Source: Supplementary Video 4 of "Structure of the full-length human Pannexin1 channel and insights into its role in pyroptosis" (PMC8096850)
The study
The authors model the structure of human Pannexin1 (PANX1), a large-pore membrane channel that releases ATP, and test its function in human macrophages made from the THP-1 monocytic cell line with PMA. They lower PANX1 with shRNAs or overexpress normal and mutant forms, then follow the cells under immune stimuli.

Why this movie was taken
It is one of three movies (4-6) of macrophages carrying PANX1 shRNA-1, given E. coli bioparticles; other movies show scrambled shRNA (1-3) and a second PANX1 shRNA (7-9). Single panel: grey transmitted-light image with a red channel. Red is the pHrodo red label on the bioparticles, a pH-sensitive dye that is brighter in acidic compartments. Imaged on an IncuCyte S3 with a 10x objective, one image stated per hour for 3 days, starting 10 h after phagocytosis; the printed clock runs from 0d 0h 0m to 2d 23h 30m. Playback 3 frames per second. No scale given. It is unsure whether R848 was also added.

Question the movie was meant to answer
What happens over three days to the appearance, contents and fate of macrophages with reduced PANX1 after they are given bacterial particles?

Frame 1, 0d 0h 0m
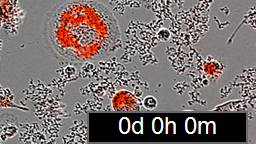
These are human macrophages, derived from THP-1 monocytes with PMA and carrying an shRNA against PANX1, and they are digesting killed bacteria. Normally a macrophage wraps its membrane around a particle. The resulting phagosome is then acidified by proton pumps and fuses with lysosomes, whose enzymes break down the cargo. pHrodo on the E. coli particles reports that acidification. PANX1 is a large-pore channel that releases ATP, a danger signal to the cell itself and its neighbours, so the experiment asks how macrophages with less of it handle this load and whether they survive it.

About 10 h after feeding, uptake and acidification are well established. One very large, flattened macrophage holds a dense ring of pHrodo-bright cargo around a paler centre, probably the nuclear region, while its thin outer lamella is almost free of signal. Smaller, compact cells are also bright, so they too have acidified cargo, and others at the edges extend narrow processes. The grainy clumps between cells stay mostly dark in pHrodo, as expected for uningested particles at neutral pH. Several small round bodies also lack signal; they may be unfed or dying cells, which one frame cannot settle. Without the scrambled control, none of this can yet be attributed to PANX1 loss.

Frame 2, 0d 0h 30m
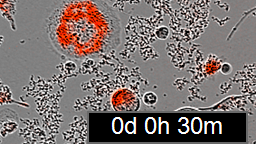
The macrophages are remodelling their shape while keeping their cargo acidic. At the upper right, one cell's granular body has moved out of view while its slender process stays anchored at the tip and now stretches back as a thin, curved strand. This fits a body pulled forward by actomyosin while rear adhesions hold. At the upper left, another cell has narrowed into a tapered process, probably by similar contraction.

In the giant macrophage, the pHrodo ring persists around the paler centre, so its phagosomes stay acidic. In the compact cell below it, the signal is now concentrated on one side and the rest has paled within a sharp, round outline. Its vesicles have probably been redistributed or the cell has rolled or rounded up; local loss of acidity is possible too.

A dark round body now touches the small bright macrophage on the right. It may be a drifting cell or a large bleb, and engulfment is not visible. Extracellular clumps remain largely unacidified.

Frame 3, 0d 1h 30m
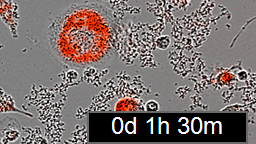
The giant macrophage keeps its cargo acidic while loose particles around it shift. The strand of particles just below its right edge has largely gone, so the cell has probably drawn it in by actin-driven ruffling and retraction, although loose particles can also drift away. Beside it, the neighbouring clump now seems to reach the cell margin, but the zone between them is filled with fine, regular streaks. Such streaks are more likely particles moving or out of focus during the exposure than a structure joining cell and clump, so this frame does not show firm contact. Any gathered particles stay dark in pHrodo, so no new acidified phagosome is seen there.

The small bright macrophage has crawled rightward relative to its neighbours, beyond the whole-field shift, and has put out thin processes. The dark round body has moved with it, which argues against chance drifting contact and favours adhesion or a shared membrane; it is still not engulfed.

The compact round cell keeps its one-sided pHrodo signal, which makes brief rolling a less likely explanation. The strand at the upper right is unchanged.

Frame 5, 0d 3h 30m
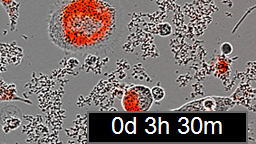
A large, flat macrophage at the lower right appears to be taking in a round body. The body arrived on its edge first, apparently joined by a short stalk; then the body moved inward as the margin spread past it, so it now lies within the cell outline. This fits actin-driven engulfment, possibly of a dying cell. However, the macrophage could have spread beneath it, and only a pinpoint of pHrodo signal lies next to the body, too little to show an acidified load.

The giant macrophage and the neighbouring clump are again separated by clear substrate, and the clump's near edge lies where it did at 0h 30m. The apparent bridge between them was therefore brief and left no visible loss from the clump, so it gives no evidence that the cell harvested particles there. Dark granules border the pHrodo ring and may be unacidified vesicles or recent cargo. The ring remains bright.

The round body beside the small bright macrophage has swung around it without being engulfed, consistent with a tether. The compact cell keeps its acidic cargo on one side while its other half is granular, suggesting stable separation of its contents.

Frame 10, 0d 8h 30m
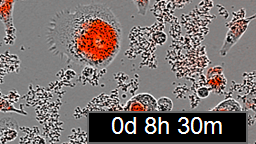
The giant macrophage is gathering its acidic cargo and polarising. Between 3h 30m and 6h 30m its pHrodo ring closed into a dense disc of about three quarters of its former area, probably as dynein carried phagolysosomes inward along microtubules. Vesicles now overlie the paler centre, so that pallor alone did not mark the nucleus reliably. The cargo then moved toward the lower right relative to neighbouring clumps while the ridged lamella behind stayed put, suggesting contraction against lasting adhesions.

At the upper right, the strand proved to be a living cell's process: its tip widened, and at 6h 30m a weakly pHrodo-positive, granular body lay at its end, reaching toward the small bright macrophage. An hour later the nearby edge of the large clump had gained a faintly pHrodo-positive patch that was not there before, while a brighter body lay back along the process and shortened into a spindle. Either a second loaded cell joined the clump, or the spindle cell left cargo there as it pulled back.

The flat macrophage has contracted into a dome. The round body disappeared as a pHrodo-positive patch emerged, which is compatible with engulfment, though exit or cargo coming into view remains possible. The body attached to the compact cell has swollen and paled, perhaps from membrane failure.

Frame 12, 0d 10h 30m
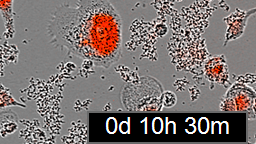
The compact macrophage swells abruptly, and its fate is open. At 9h 30m it was still sharply outlined, with its pHrodo signal spread into a broad band. An hour later it has ballooned into a pale, thin-walled, finely granular sphere, its coarse remains gathered at the lower side. Water entry through a failing or leaky membrane would dilute the cytoplasm in this way, as in early lysis, but no rupture is visible. Some pHrodo signal persists in the gathered cargo, and the clock covers part of that side, so the dimming cannot be read as a complete loss of acidity. Its attached body looks denser again.

The small bright macrophage's companion disappeared between 9h 30m and 10h 30m, as the macrophage became rounder and more granular. Bleb retraction would fit, as would engulfment or detachment.

The giant macrophage continues to polarise: its acidic cargo is pressed toward the right margin, while some vesicles trail into the broad lamella behind. That cell still keeps its phagolysosomes acidic, so the swelling is local to one macrophage.

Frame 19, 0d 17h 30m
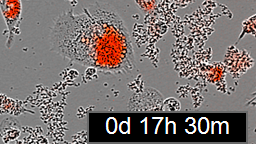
The giant macrophage is consolidating its acidic cargo while its surface stays active. The packed core now covers little more than half the area it had at the start. The cell briefly pushed a smooth lamella past the cargo at 12h 30m and withdrew it within an hour; by 16h 30m fine radial strands, probably retraction fibres, fringe that margin. From 13h 30m, bright, rounded vesicles become distinct around the packed core, perhaps phagolysosomes enlarging by fusion or poor emptying. The intense pHrodo signal shows that acidification continues, but not how well digestion proceeds.

A weakly pHrodo-positive, particle-laden body lies beside the large clump at 15h 30m and reaches the small bright macrophage by 17h 30m. A similar body stood at the right edge of the field at 14h 30m, and the clump's own faint patch was still in place at 15h 30m and 16h 30m, so this is probably a motile macrophage arriving from the right. The small bright macrophage carries a round body on a stalk from 14h 30m to 16h 30m, which is not visible at 17h 30m. A companion that goes and comes back fits a bleb that extends and retracts, though separate bodies or uptake remain possible.

The ballooned cell's rim has faded into a grainy disc, as expected of a leaky cell. However, pHrodo-positive cargo is still plain at 16h 30m, so acidity is not wholly lost.

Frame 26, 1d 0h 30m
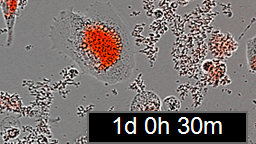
The giant macrophage is losing its polarity, respreading and probably taking in another body. From 19h 30m a broad lamella advances below and to the right of its cargo, while the pHrodo-bright core moves back from the margin toward the cell centre. Actin-driven spreading with microtubule-based recentring would explain this. As the lamella arrives, a round, particle-covered body at the lower edge comes to lie against the core at 20h 30m, sits as granular remains in a notch of the core at 21h 30m and is gone at 22h 30m. That sequence favours engulfment, although the body never becomes clearly pHrodo-positive and could have lain on top of the cell.

The small macrophage loses its brightest pHrodo signal between 18h 30m and 21h 30m and then holds at a lower level. Over the same hours a round, sharp-rimmed companion persists at its side and comes to contain pHrodo signal itself. Cargo moving into the companion would fit, as would a second loaded cell and some loss of acidity under stress.

The ballooned cell's rim is sharp again; the cell has shrunk slightly and become more granular, and its acidic cargo persists at the lower pole. Swelling with partial volume recovery fits, although its viability is unproven.

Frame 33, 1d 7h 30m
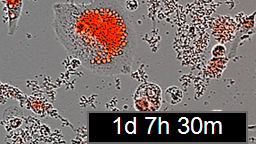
The giant macrophage spreads its acidic cargo again and packs it into large compartments: the pHrodo-bright core grows to about one and a half times its area over these seven hours. The rounded vesicles become a nearly continuous beaded rim, and by 3h 30m a tail of them curves around the paler, granular zone. Fusion or slow emptying of phagolysosomes still fits, and so does a flatter cell spreading the same cargo more thinly. A small pHrodo-positive body touches its upper edge at 6h 30m, and an hour later a distinct dark-textured spot lies in the core's upper left. Uptake of a loaded cell or fragment is possible, but the two cannot be linked with certainty.

At the lower left, a macrophage extends a thin process from 1h 30m, and its pHrodo-bright body has moved out along that path by 7h 30m, showing that this clump also contained a living cell. The upper-right process broadens, then a pHrodo-positive body appears beside the particle-laden cell.

The small macrophage's round companion swings to its upper pole, and its pHrodo signal holds level. The swollen macrophage now shows vacuole-like compartments and acidic cargo at its lower pole, which is hard to square with simple lysis.

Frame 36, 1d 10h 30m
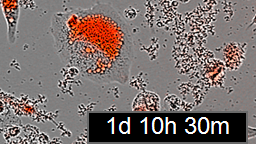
The giant macrophage is rearranging its acidic compartments without visibly losing acidity. Its pHrodo-bright core becomes a crescent with a sharp concave edge around a paler, granular zone, while the vesicle tail thins and partly separates. Transport along microtubules, perhaps around the nucleus, would explain this. A dark-textured, pHrodo-positive body lies at the core's left side at 8h 30m, is indistinct at 9h 30m, and stands out at the upper left at 10h 30m. It could be one mobile cargo body, but its continuity and its position inside the cell are unproven.

The small macrophage's companion stretches into a bright-rimmed capsule at 9h 30m and is gone an hour later, when the macrophage shows a new, strongly contrasted streak. Engulfment is possible, as is detachment or collapse. The particle-laden cell elongates toward the upper-right cell, moves away by 9h 30m, then returns to touch the small macrophage, confirming that it is motile. At the lower left, a macrophage appears to draw nearby particles onto itself as its acidic cargo becomes more compact.

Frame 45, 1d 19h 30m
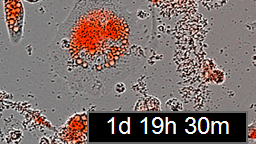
The giant macrophage is still redistributing acidic cargo while it spreads. Its crescent-shaped core develops a paler patch by 13h 30m and has split into two pHrodo-bright lobes by 19h 30m. Large vesicles now almost encircle the granular zone, which fits microtubule transport around a nucleus or other central organelles. Its lower margin advances mainly after 16h 30m into a broad, thin lamella, so the cell remains actively adherent. A dark-textured patch marks the left of the core at several times up to 16h 30m, which favours a mobile load carried in or on the cell.

The upper-left macrophage, already full of large acidic vesicles at 12h 30m, meets two weakly pHrodo-positive, particle-laden bodies at its tail at 14h 30m. They overlap the cell body from 15h 30m to 17h 30m and are no longer visible by 18h 30m, when the cell is a smooth spindle again. Engulfment would explain this, but they may have crawled away. A similarly loaded macrophage appears beside the clock at 19h 30m, so enlarged phagolysosomes are not peculiar to the giant cell.

The small macrophage and its particle-laden neighbour are still distinct at 14h 30m. An hour later one remains and a similar body lies lower down, so one probably crawled away. A compact, strongly acidic cell also moves freely, from within the clump at 16h 30m to beside the giant macrophage at 18h 30m.

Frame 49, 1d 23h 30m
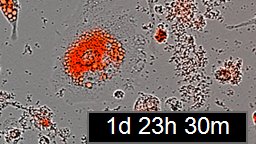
The giant macrophage is regrouping its acidic cargo and probably still sampling its surroundings. A weakly pHrodo-positive, particle-laden body touches its lower-left edge at 20h 30m and is gone an hour later, leaving granular lamella there. Uptake is possible, but so is departure, since loaded cells here are motile. At 20h 30m a compact, coarse-textured, strongly pHrodo-positive body also stands out in the right-hand lobe and is indistinct an hour later; it may be an engulfed loaded cell or a tight cluster of phagolysosomes. The two lobes rejoin by 22h 30m, so their separation was reversible, and by 23h 30m the core has shifted down and left, consistent with microtubule transport and cell contraction. A pale inclusion within it becomes ring-like at 23h 30m; this may be a vacuole or engulfed body, or cytoplasm showing between vesicles.

The upper-left macrophage withdraws along a thinning tail while keeping its enlarged acidic vesicles. On the right, the weakly pHrodo-positive cell pulls free of the clump by 20h 30m, then becomes broad and lobed. A compact, bright cell lies within the top of the clump at 22h 30m and is gone from there when one appears left of the clump at 23h 30m, so it has probably crawled out. Cargo-laden cells thus remain motile and acidified nearly two days on, without clear lysis.

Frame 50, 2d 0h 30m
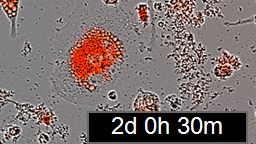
The giant macrophage is repolarising by pulling in its right side while its acidic cargo stays together. The granular lamella to the right and below right has largely gone, leaving clear substrate with scattered particles, while grainy, ridged lamella remains at the lower left. This fits actomyosin contraction with adhesions on that side holding. Some granular material may have been carried inward, but detachment is equally possible. The core's left edge draws in and its right-hand gaps partly fill with pHrodo signal, so vesicles are compacting again around the persistent lower pale zone. The inclusion's ring is less distinct, favouring changing vesicle packing over a stable engulfed body.

The compact, bright macrophage left of the clump has probably crawled up and left, as a similarly bright, now elongated cell lies there. It carries its acidic load during migration. The lobed cell on the right gathers into a rounded, sharp-rimmed body below a particle-rich lobe, so it may be contracting or rounding under stress. The swollen macrophage persists without visible rupture.

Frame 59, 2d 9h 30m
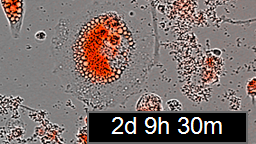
The giant macrophage is filling with vacuole-like vesicles and has probably taken in at least one other cargo-loaded cell. Two compact, pHrodo-bright cells reach its upper margin and touch it at 3h 30m. At 4h 30m a coarse-textured, strongly acidic body with a bright rim lies at the same place but inside the vesicle collar, while one compact cell lies free at the opposite upper side. By 5h 30m the body sits in the arm of the core with vesicles outside it, and by 6h 30m two such bodies are visible; they then change position within the core. Engulfment of one cell is the simplest reading; the second body could be another cell or part of the first, and a cell crawling beneath the macrophage is not excluded.

Rounded vesicles multiply into a collar several rows deep by 5h 30m and nearly encircle the cell centre by 9h 30m. They look refractile and paler than the core, yet the larger ones carry pHrodo signal of their own. This favours swollen, dilute phagolysosomes, as known when lysosomes hold undigested material (PMC9559593), over lipid droplets, although some droplets may be mixed in. The dense core remains strongly acidic, now as a crescent around the pale zone.

The cell has respread to the right, reversing its repolarisation. The rounded cell beside the clump has re-elongated into a granular, weakly pHrodo-positive body, so its rounding was probably not terminal.

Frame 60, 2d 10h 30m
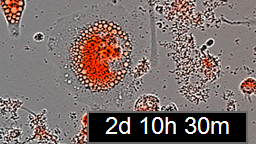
The giant macrophage is rearranging its edge and contents while its cargo stays strongly acidic. A compact, particle-laden body with weak pHrodo signal now lies against its right side, close to where the lamella margin was lined with particles an hour ago. Some loose particles beyond that margin are gone. Retraction could have swept particles into a heap on folded membrane, but a small loaded cell may equally have arrived. It remains outside the vesicle collar, so uptake is not shown.

On the opposite side, a thin lamella spreads up and left, so the cell is still adherent. The collar becomes more continuous at the top. The coarse-textured acidic bodies, which lay in the upper part of the core an hour ago, now lie toward its right side, above a pale pocket. They are still moving within the cell, and nothing yet shows them being digested. A few refractile vesicles outside the collar lack obvious pHrodo signal, unlike the larger collar vesicles, so those few may be lipid droplets or neutral vacuoles.

The dark body on the weakly pHrodo-positive cell beside the clump now stands out on a beaded stalk, suggesting a tethered bleb or fragment. The swollen macrophage stays intact.

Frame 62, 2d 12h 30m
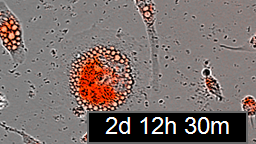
Between 11h 30m and 12h 30m the loose particles are swept away while adherent macrophages hold on. The large clump vanishes within one hour, small particles scatter everywhere and the field jumps. Wells carrying scrambled shRNA clear in the same hour, so a shared disturbance such as plate handling, not phagocytosis, removed the particles. The clump was therefore mostly weakly attached material; a weakly pHrodo-positive macrophage emerges as a narrow spindle, its dark body still at one pole, which supports a genuine membrane attachment. The swollen macrophage would now lie behind the clock, so its fate is unknown.

The giant macrophage keeps its vesicle collar and thin upper lamella. The particle-laden body on its right had already gone by 11h 30m, with granules left on the lamella, so uptake remains unproven. Two dark-textured bodies stood out in the core at 11h 30m, so they are moving or changing in visibility rather than clearly digested. The core's upper-right arm, where one of them lay, then fades as the pale zone broadens, while the rest stays bright: probably movement of that body and other acidic vesicles, though local loss of acidity is possible.

The upper-left macrophage comes further into view, packed with rounded, pHrodo-positive vacuoles.

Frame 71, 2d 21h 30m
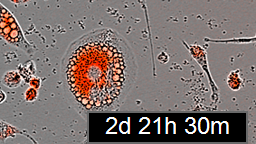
The giant macrophage is recentring its acidic cargo around a central organelle while its vacuoles enlarge. The dark-textured acidic bodies lie in the core's upper right at 13h 30m and 14h 30m, so the pHrodo signal returns there for two hours. From 15h 30m they can no longer be told apart and that region is pale again; they may have dispersed, been digested or moved behind other vesicles. From 15h 30m a round, granular pale area persists within the core, and its border with the cargo is sharp at times, as for a nucleus. Further pale patches toward the lower right could be additional nuclei, which would fit a fused giant cell, but this needs a nuclear stain.

The widest collar vacuoles are now nearly twice as wide as the first distinct ones on day one. The upper-left macrophage's vacuoles enlarge more clearly still, and both cells' vacuoles keep pHrodo signal. Coalescence or osmotic swelling of phagolysosomes would explain this.

The weakly pHrodo-positive macrophage extends the stalk bearing its dark body into a long process, then moves its cell body up along that path, trailing a tail. The dark body thus probably sat at a process tip.

Rounded cells gather on the left; some are strongly acidic and others pale, so their viability is uncertain.

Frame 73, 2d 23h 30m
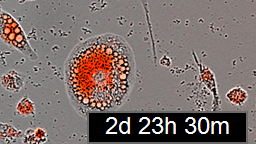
The giant macrophage ends the third day attached and still holding strongly acidic cargo. The pale area in its core is sharpest at 22h 30m, then partly overlain by pHrodo signal, as a nucleus could be when vesicles cross it. The thin right lamella draws closer to the vesicle collar, which loosens at the lower right, suggesting modest contraction and vesicle redistribution.

The gathered cells on the left disperse: one strongly acidic cell forms a tapered tail before becoming compact again, so at least this cell was probably alive. On the right, a compact loaded cell broadens and its signal looks less dense, probably because spreading spreads out its vesicles. The spindle macrophage's body moves back down its trailing process, reversing course, while the neighbouring process withdraws.

Cargo-loaded cells thus remain active without clear lysis. In two scrambled-shRNA wells from the same experiment, the one giant macrophage in each field lost most of its pHrodo signal within the first 14 hours and then lay motionless. The contrast fits a role for PANX1 in this death, but it rests on a few chosen cells.

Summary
Macrophages enclose bacteria in phagosomes, acidify them with proton pumps and fuse them with lysosomes; pHrodo reports the acidity. At 0h, about 10 h after feeding, the giant macrophage already held a ring of acidic cargo. It packed this into an off-centre disc by 8h 30m, covering little more than half its first area by 17h 30m, probably by transport along microtubules, while the cell polarised. It later respread, and the cargo regained its first area by 1d 8h 30m. Rounded vesicles became distinct from 13h 30m, formed a collar nearly encircling the cell centre by 2d 9h 30m, and the widest nearly doubled in width by 2d 19h 30m. The cargo meanwhile became a crescent, split into two lobes (1d 19h 30m) and rejoined, staying strongly pHrodo-positive throughout. Other macrophages crawled, contracted and re-extended; a spindle-shaped one also filled with growing, pHrodo-positive vacuoles. One compact macrophage ballooned at 10h 30m yet remained outlined at 2d 11h 30m. Between 2d 11h 30m and 12h 30m most loose particles vanished here and in the scrambled wells alike, so a shared fluid disturbance is likely. The giant macrophage was still attached and acidic at 2d 23h 30m.

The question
The movie shows that macrophages carrying PANX1 shRNA-1 can stay attached, motile and loaded with acidic cargo for three days, while some fill with growing vacuoles (2d 9h 30m, 2d 23h 30m). No unequivocal lysis was seen; the swollen cell is ambiguous and was lost from view. The controls sharpen this. In two scrambled-shRNA movies the one giant macrophage in each field lost most of its pHrodo signal by 8h 30m or 13h 30m and then lay motionless, whereas two more movies with shRNA-1 and one with shRNA-2 show persistent, vacuole-filled, acidic cells. Survival with vacuolation thus goes with PANX1 loss across two shRNAs. These are a few chosen fields, however, with no viability dye and no counts, and persistent pHrodo shows acidity, not how much was digested.

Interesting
First, the vesicles that grow around the cargo carry pHrodo signal of their own, clearest in the largest. This favours swollen phagolysosomes over the lipid droplets of foamy macrophages; lysosomes are known to swell when undigested material accumulates (PMC9559593). Why PANX1 loss would go with this is open. In mouse macrophages, blocking PANX1 reduced ATP-driven lysosomal leakage (PMC8863609), so knockdown cells might keep overloaded lysosomes intact; this is a guess. LAMP1 and BODIPY labelling plus a galectin-3 leakage reporter, in knockdown and control cells, would test it.

Second, one macrophage balloons at 10h 30m, then keeps acidic cargo and an outline for two days. It may have partly recovered its volume, or be an intact corpse; my confidence is low. Propidium iodide, LDH release and a mitochondrial-potential dye would help.

Third, two loaded cells touch the giant macrophage at 2d 3h 30m, and at 4h 30m a coarse-textured acidic body lies inside its vesicle collar at that spot, moving within the core afterwards. Engulfment of at least one cell is likely, with moderate confidence. It matters because apoptotic cells release "find-me" nucleotides through PANX1 (PMC5979498), yet contact and uptake seem to occur here with PANX1 reduced. Two differently labelled populations, imaged confocally every few minutes, would test it.

